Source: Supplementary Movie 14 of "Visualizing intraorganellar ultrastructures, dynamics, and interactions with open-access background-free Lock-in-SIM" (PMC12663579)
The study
The authors present Lock-in-SIM, a reconstruction method for two-dimensional structured illumination microscopy that separates in-focus signal, which is modulated by the illumination pattern, from unmodulated background. They apply it to organelles in fixed and living cells.

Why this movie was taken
It is one of the live-cell applications, a two-colour time-lapse of mitochondria in living U2OS cells (human osteosarcoma line) transfected with plasmids for both markers; no drug treatment is described. Cyan is Tomm20-EGFP, which labels the mitochondrial outer membrane, so the interior is not labelled. Red is mCherry-Drp1 (dynamin-related protein 1, a protein known to act in mitochondrial division); the paper describes the red signal as Drp1 oligomers. Single merged panel, Lock-in-SIM reconstruction of a single focal plane. The printed clock runs from 0.00 to 199.76 s; the exact frame interval is not stated for this movie. Many file frames are repeats (about 90 distinct of 578). Scale bar 1 µm.

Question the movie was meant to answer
How do neighbouring mitochondria and the Drp1 signal behave relative to each other over time?

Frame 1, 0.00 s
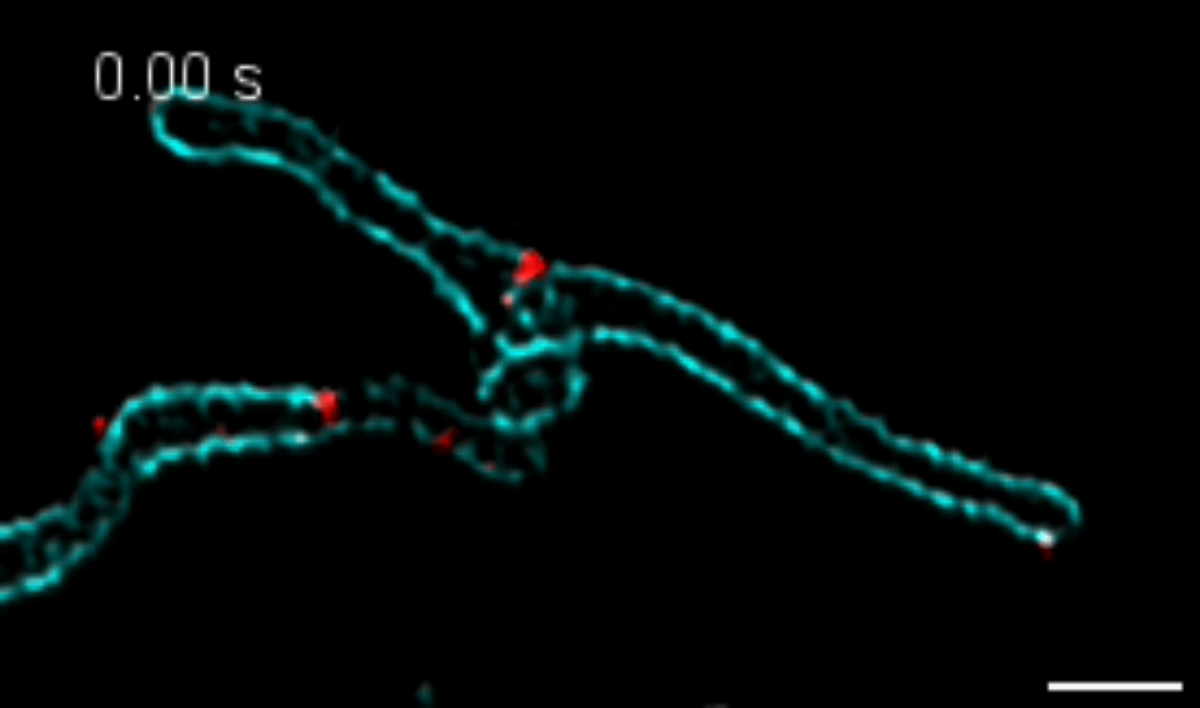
These are mitochondria in a living U2OS cell, outlined by Tomm20, a receptor subunit of the protein import complex in the outer membrane. Each tubule therefore appears as two parallel walls, about 0.35 µm apart, around an unlabelled interior; that matches the roughly 0.32 µm width reported for U2OS mitochondria (PMC4755738). From other work, mitochondria continually divide, fuse and move along the cytoskeleton. Drp1 cycles between the cytosol and the outer membrane, where adaptors recruit it; it assembles into oligomers around sites often pre-constricted by ER and actin, and GTP hydrolysis tightens them. Many Drp1 clusters never lead to division, so the movie tests which ones accompany a change in neighbouring mitochondria.

At the start, two long arms meet at a crowded junction beside a small rounded outer-membrane profile, while a second mitochondrion reaches toward it. The largest Drp1 cluster sits at the junction, where the walls are interrupted. Another spans much of the second tubule's width, exactly where its strong outline gives way to a faint, narrower stretch; smaller clusters lie along that stretch and near one arm's free tip. These may be prospective division sites, but no division has been seen yet. The faint stretch may be thinned or simply leave the focal plane, so one plane cannot establish whether the arms, round profile and second tubule are continuous or merely overlap.

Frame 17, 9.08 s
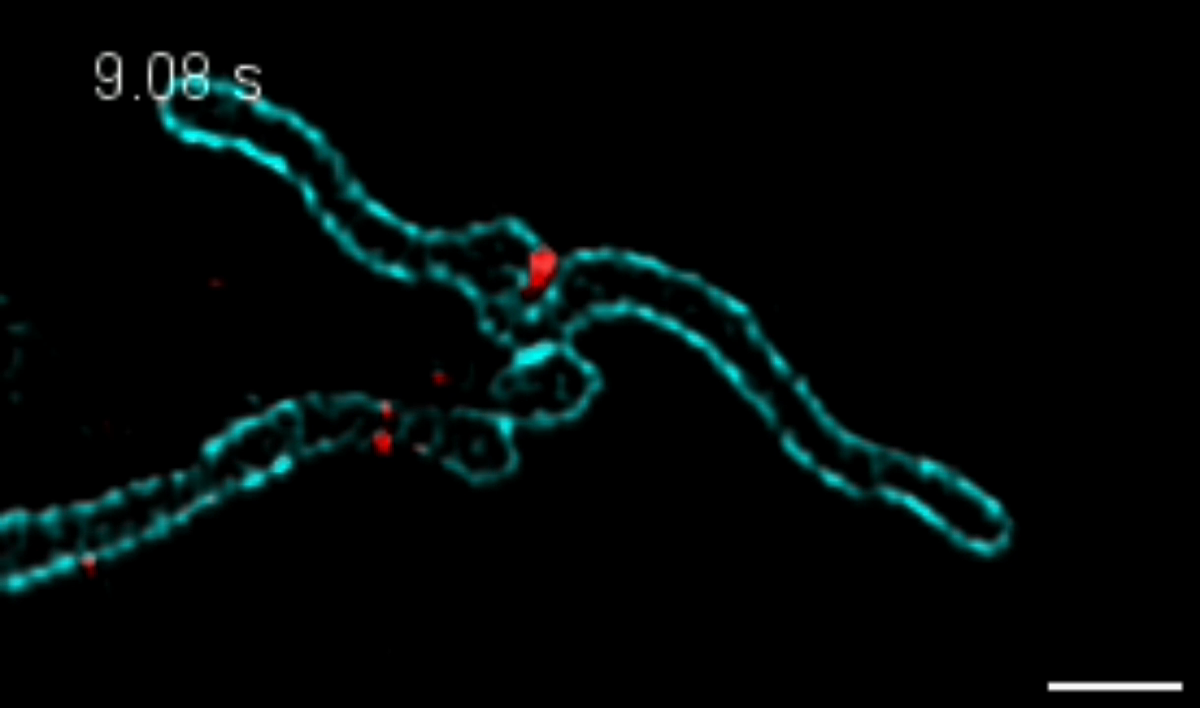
The Drp1 assembly at the junction is the stable one: it stays put for all nine seconds while the membranes around it reshape. The upper arm's end swells into a rounded shoulder, and a notch forms between the two arms right at the cluster. Drp1 may be holding or tightening a constriction, but the outer membranes still crowd together below it, so separation is not established. The long arm also bows and its free tip draws in by about half a micrometre, probably from cytoskeletal pulling or slackening.

On the second mitochondrion, Drp1 turns over instead. The large cluster lasts to about 4.5 s and is gone by 6.8 s, when both walls run through the formerly faint stretch to a closed tip. That cluster therefore did not cut the tubule there, and focus probably explains much of the faintness. By 9 s two Drp1 spots flank the tubule nearer its tip, perhaps a new assembly. The round profile closes into a ring at times, suggesting a separate body pressed against both neighbours.

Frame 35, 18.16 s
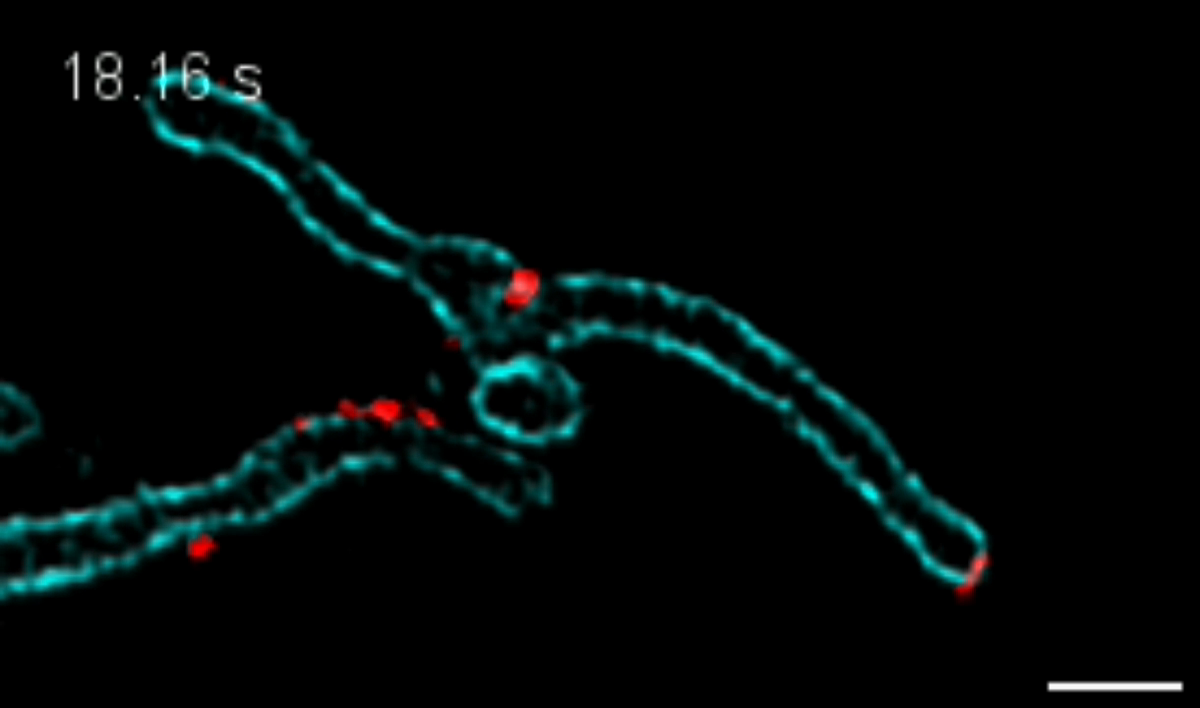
On the second mitochondrion, Drp1 assembles and rearranges without cutting the tubule. Its two spots persist on opposite walls until 13.6 s, as expected where one focal plane crosses a Drp1 collar, though two separate clusters would look the same. At 15.9 s Drp1 forms one elongated patch over a faint, apparently narrow stretch. By 18.2 s it is a row of puncta along the wall facing the junction, and both walls can be followed past it toward the tip. The collar, if there was one, probably came apart or slid rather than completing fission.

That tip, pressed against the round body at 13.6 s, now lies clear of it. The round body shows a complete outline, strengthening the case that it is separate.

The junctional Drp1 persists beside a small membrane loop visible from 11 to 16 s, but the arms remain joined or overlapped beneath it. Drp1 also returns to the long arm's tip from 13.6 s, after being absent there from about 7 to 11 s; that end was already closed, so this is recruitment without a visible division. In other U2OS cells most mitochondrial Drp1 oligomers are likewise not engaged in fission, and some circle around tips (PMC13364638).

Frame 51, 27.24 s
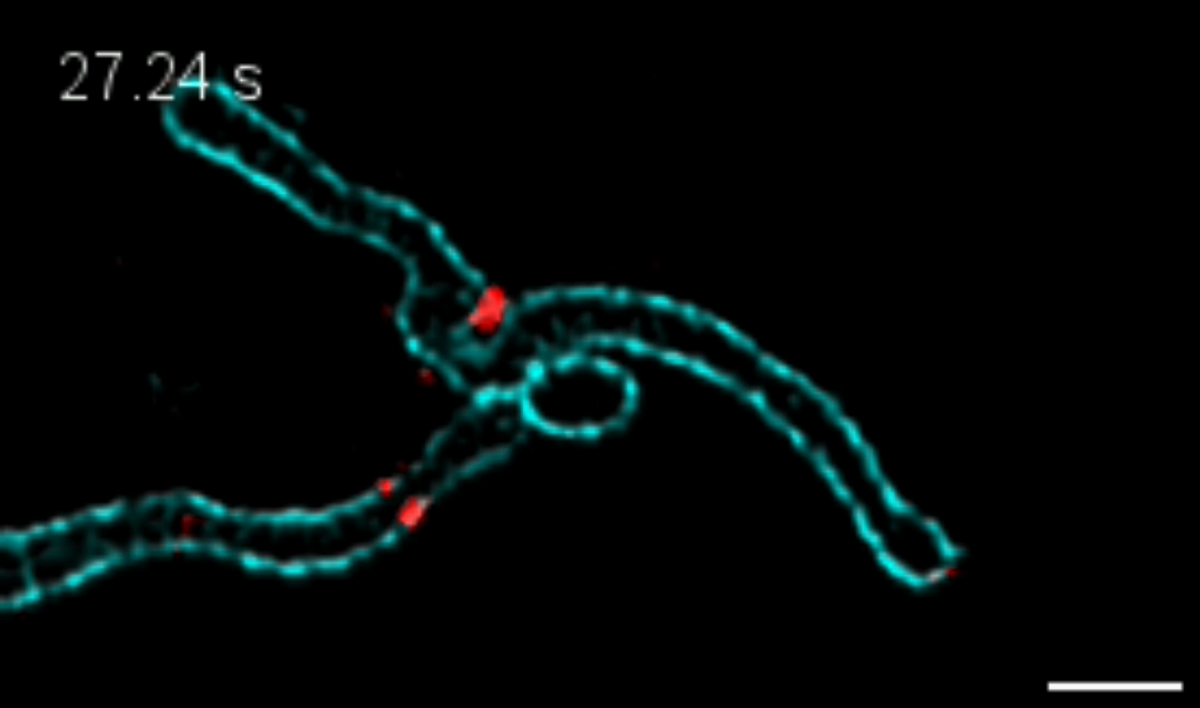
The second mitochondrion again assembles Drp1 at a neck near its tip, now with a clearer change in the membrane. At 20.4 s the segment beyond the Drp1 swells; at 22.7 s the outline breaks at the neck, leaving a pod-like end and only weak Drp1. Drp1 then returns, and by 27.2 s two spots flank the neck, with faint walls running past them. Either the tubule constricted and reopened, or the neck briefly left focus; completed division is not shown.

The same tip swings across to touch the round body and junction by 25 s. Their outer membranes press close enough for Tomm20 outlines to merge, but the round body keeps its own wall, so this is contact, not demonstrated fusion.

The upper arm also narrows at 20.4 s without obvious Drp1 at its waist. At 22.7 s its outline is interrupted there and a small Drp1 spot sits right at the break; by 25 s the spot is gone and both walls are back. Mechanical narrowing that briefly attracts Drp1 fits this order, though one time point with Drp1 could be chance. The junctional Drp1 persists within a U-shaped membrane pocket, suggesting a deepening cleft or two abutting ends. The long arm's tip Drp1 peaks at 20.4 s and has largely dispersed by 22.7 s.

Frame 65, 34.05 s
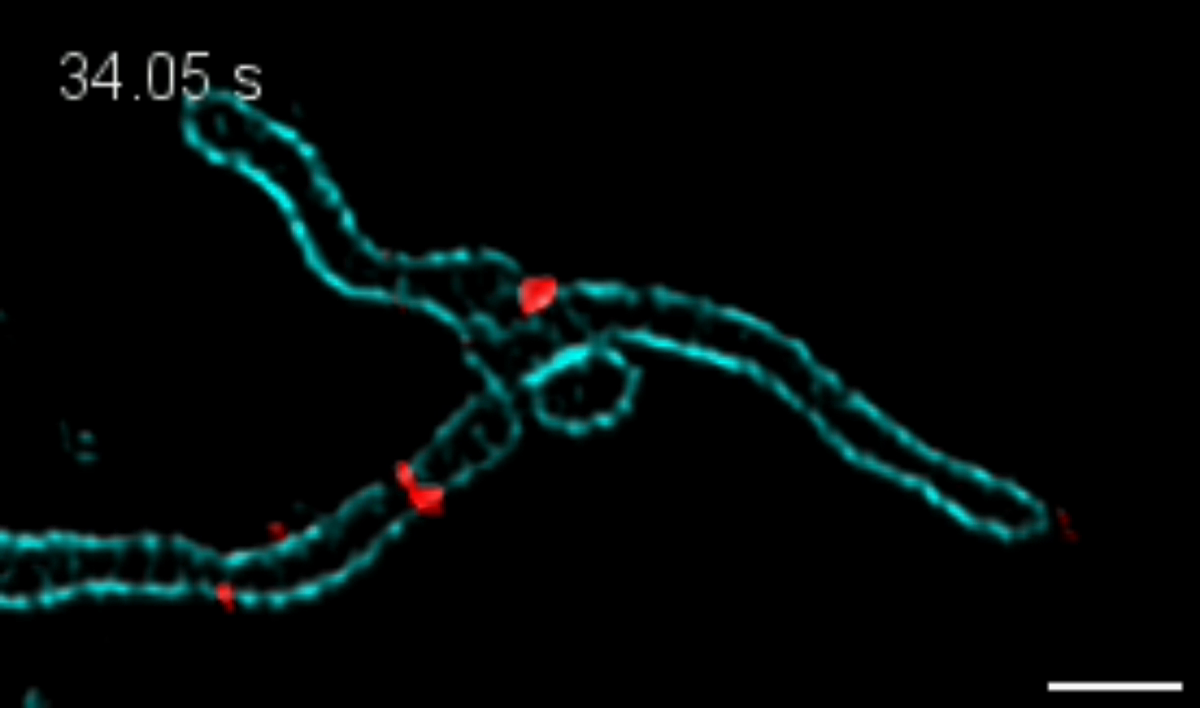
Drp1 at the second mitochondrion's neck is consolidating. The two flanking spots grow by 29.5 s, a thin bridge joins them by 31.8 s, and by 34 s they form a continuous band across the tubule. This supports an assembling collar over two unrelated clusters, and unlike the earlier assemblies it has held its place for about seven seconds. The outer membrane tapers into the band at 29.5 s and is interrupted there by 34 s, so constriction is likely. Both sides still abut it, however, and no gap yet proves fission. The pod beyond has a rounded end that stays pressed against the junction, which may tether it.

Farther back on the same mitochondrion, Drp1 gathers on one wall, then on both beside a modest narrowing, possibly a second site.

The junctional Drp1 shifts about a third of a micrometre with its membranes as the upper arm bends, so it is probably attached to them; the U-shaped pocket flattens without clear separation. The long arm straightens and its tip advances about 0.7 µm, probably through cytoskeletal pulling, with a faint Drp1 speck keeping just ahead.

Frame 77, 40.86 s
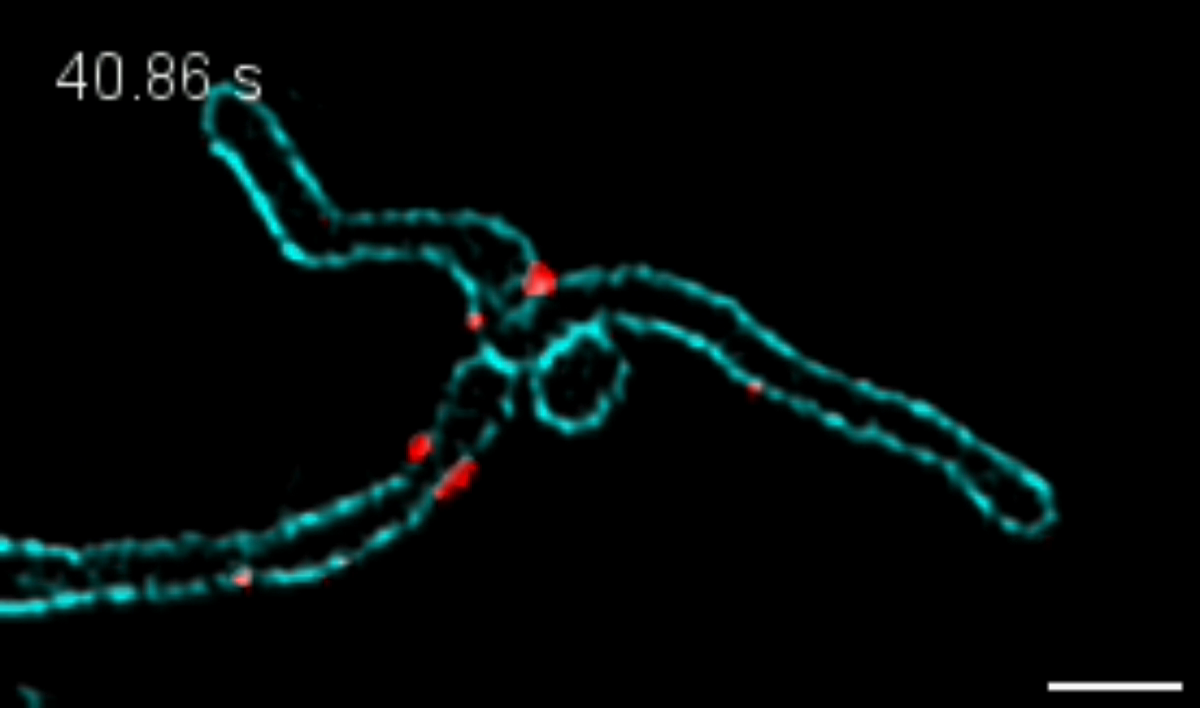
The collar-like Drp1 at the second mitochondrion's neck again rearranges without visible fission. The band loses its bridge by 36.3 s, leaving a large spot on one wall and a speck on the other. By 40.9 s two strong spots flank the neck, about 0.4 µm apart, with pod and tubule still aligned across it. So the earlier "consolidation" was not steady. Oligomers are probably exchanging or shifting around the neck, though a tilting ring crossing the focal plane could look similar. The mitochondrion now bends there, while the pod's tip stays against the junction.

At the junction, a second Drp1 cluster appears faintly by 36.3 s and strengthens on the upper arm's opposite wall, facing the persistent one. Outer membrane crosses between or just beyond them from 38.6 s, favouring a closed arm end abutting its neighbour. Whether Drp1 helped close it is unknown, since no division was caught.

Farther back, the possible second site fades to one spot and the narrowing disappears, so it was not a committed constriction.

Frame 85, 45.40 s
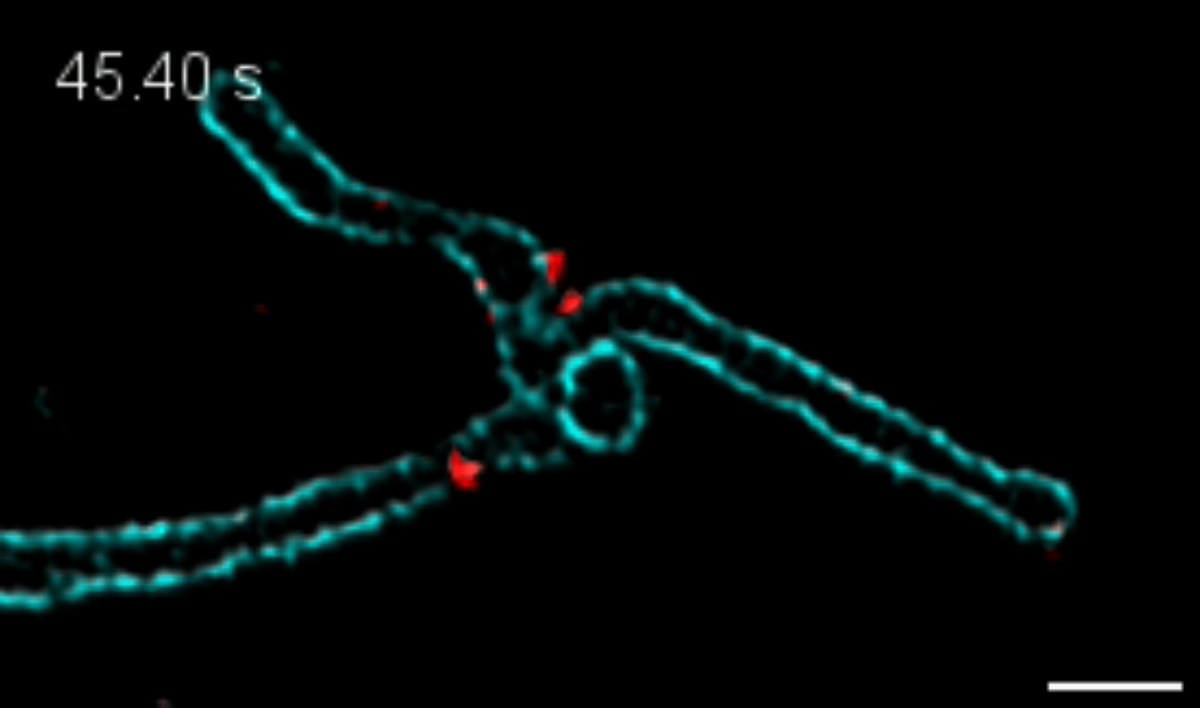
The persistent junctional Drp1 cluster divides between neighbouring mitochondria. It stretches into a spike at 43.1 s, and by 45.4 s two spots sit about 0.3 µm apart, one on the upper arm's shoulder and one at the long arm's end, with a cleft between them. The long arm shows a rounded, nearly closed end at 43.1 s, favouring two abutting ends that shared Drp1. In other U2OS cells Drp1 can remain on one or both new ends after fission, and merged clusters can also split without it (PMC4755738). Membranes still crowd beneath the spots here, so separation is unproven. The opposing cluster weakens to specks.

At the second mitochondrion's neck, one flanking spot shrinks and disappears, leaving a single compact cluster where the interrupted walls converge. Tightening of the neck or loss of Drp1 from one side could explain this. The pod straightens into line with the tubule, still touching its neighbours, so division is not established.

The upper arm's midsection narrows and its outline breaks at 43.1 s without obvious Drp1 there, then partly recovers. As at 20.4 s, mechanical strain or focus is likelier than fission.

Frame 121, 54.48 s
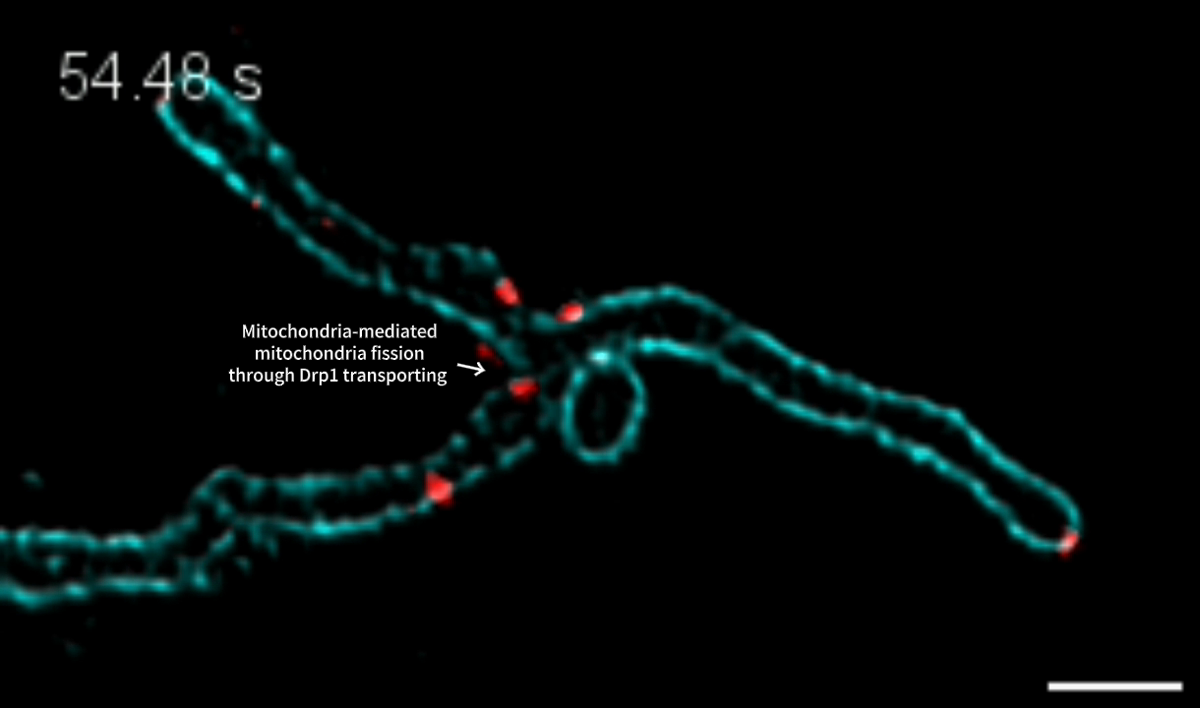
Drp1 now gathers where the upper arm's lower end touches the pod tip of the second mitochondrion, and it may be passing between them. At 47.7 s a cluster sits on the arm's outer wall, regrown close to where the opposing cluster had been at 41–43 s, with specks at the contact. By 49.9 s that cluster is gone and a spot marks the contact itself, about half a micrometre away; by 54.5 s it caps the pod while another lies beside the arm. The authors' caption calls this fission through Drp1 transport, but the arm carried Drp1 on this wall before the contact did. The contact spot could therefore have come from the arm as easily as from the pod, and at 2.3 s sampling fresh recruitment looks alike.

The two junctional clusters separate to about 0.5 µm by 49.9 s, staying with their own membranes. This supports a split Drp1 pool on two abutting ends, though outer membrane still bridges beneath. Weak Drp1 also appears at 52.2–54.5 s where the round body touches the long arm, a second contact marked by Drp1 without division.

The pod's neck keeps one compact cluster, joined briefly by another on the opposite wall at 49.9 s, without division. Farther back, the mitochondrion kinks sharply by 54.5 s, probably from cytoskeletal force. The upper arm's midsection has both walls again by 49.9 s, so it did not divide there.

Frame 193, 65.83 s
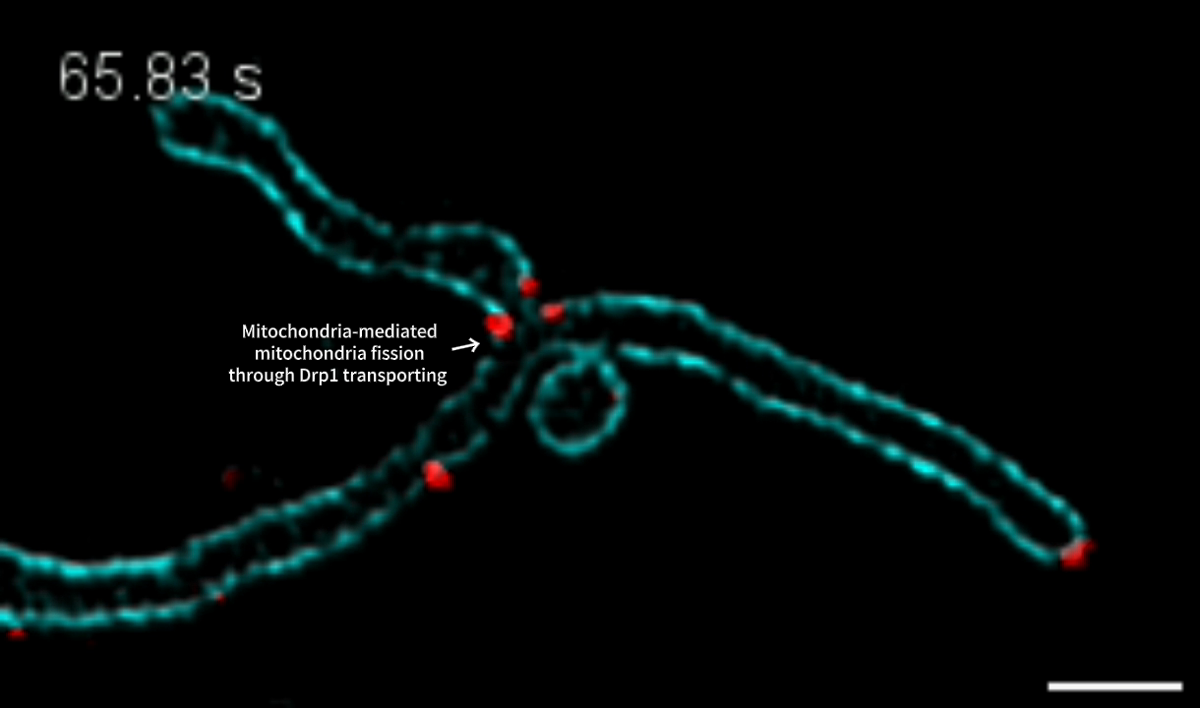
Drp1 at the contact changes sides, from the second mitochondrion's pod tip to the upper arm. At 56.8 s, as the pod tip meets the arm, the cap and the neighbouring speck give way to one cluster, which stays at the contact through 61.3 s. By 63.6 s it lies mainly on the arm's lower wall, with a speck toward the pod, and by 65.8 s it is strong there, about half a micrometre from the pod cap's earlier position. From 56.8 s it advances only about 0.1 µm or less per time point, some 40 nm per second, and never disappears. That continuity favours one moving cluster over loss and fresh recruitment, and the speed is close to that of Drp1 clusters travelling along U2OS mitochondria (PMC4755738). This fits the authors' Drp1 transfer, though membrane movement could carry it and the pod need not be its source.

Drp1 now flanks the arm's end on both walls, about 0.35 µm apart, perhaps a collar, but no gap proves fission. The pod's far wall appears to run into the long arm's lower wall; contact or fusion could explain this.

The Drp1 where the round body touches the long arm brightens at 56.8 s and is gone by 59 s, while the contact holds. At the pod's neck, Drp1 briefly occupies both walls at 59.0 s, then returns to one. The wall opposite can be followed past it by 65.8 s, and the kink farther back has straightened, so this neck has again not divided.

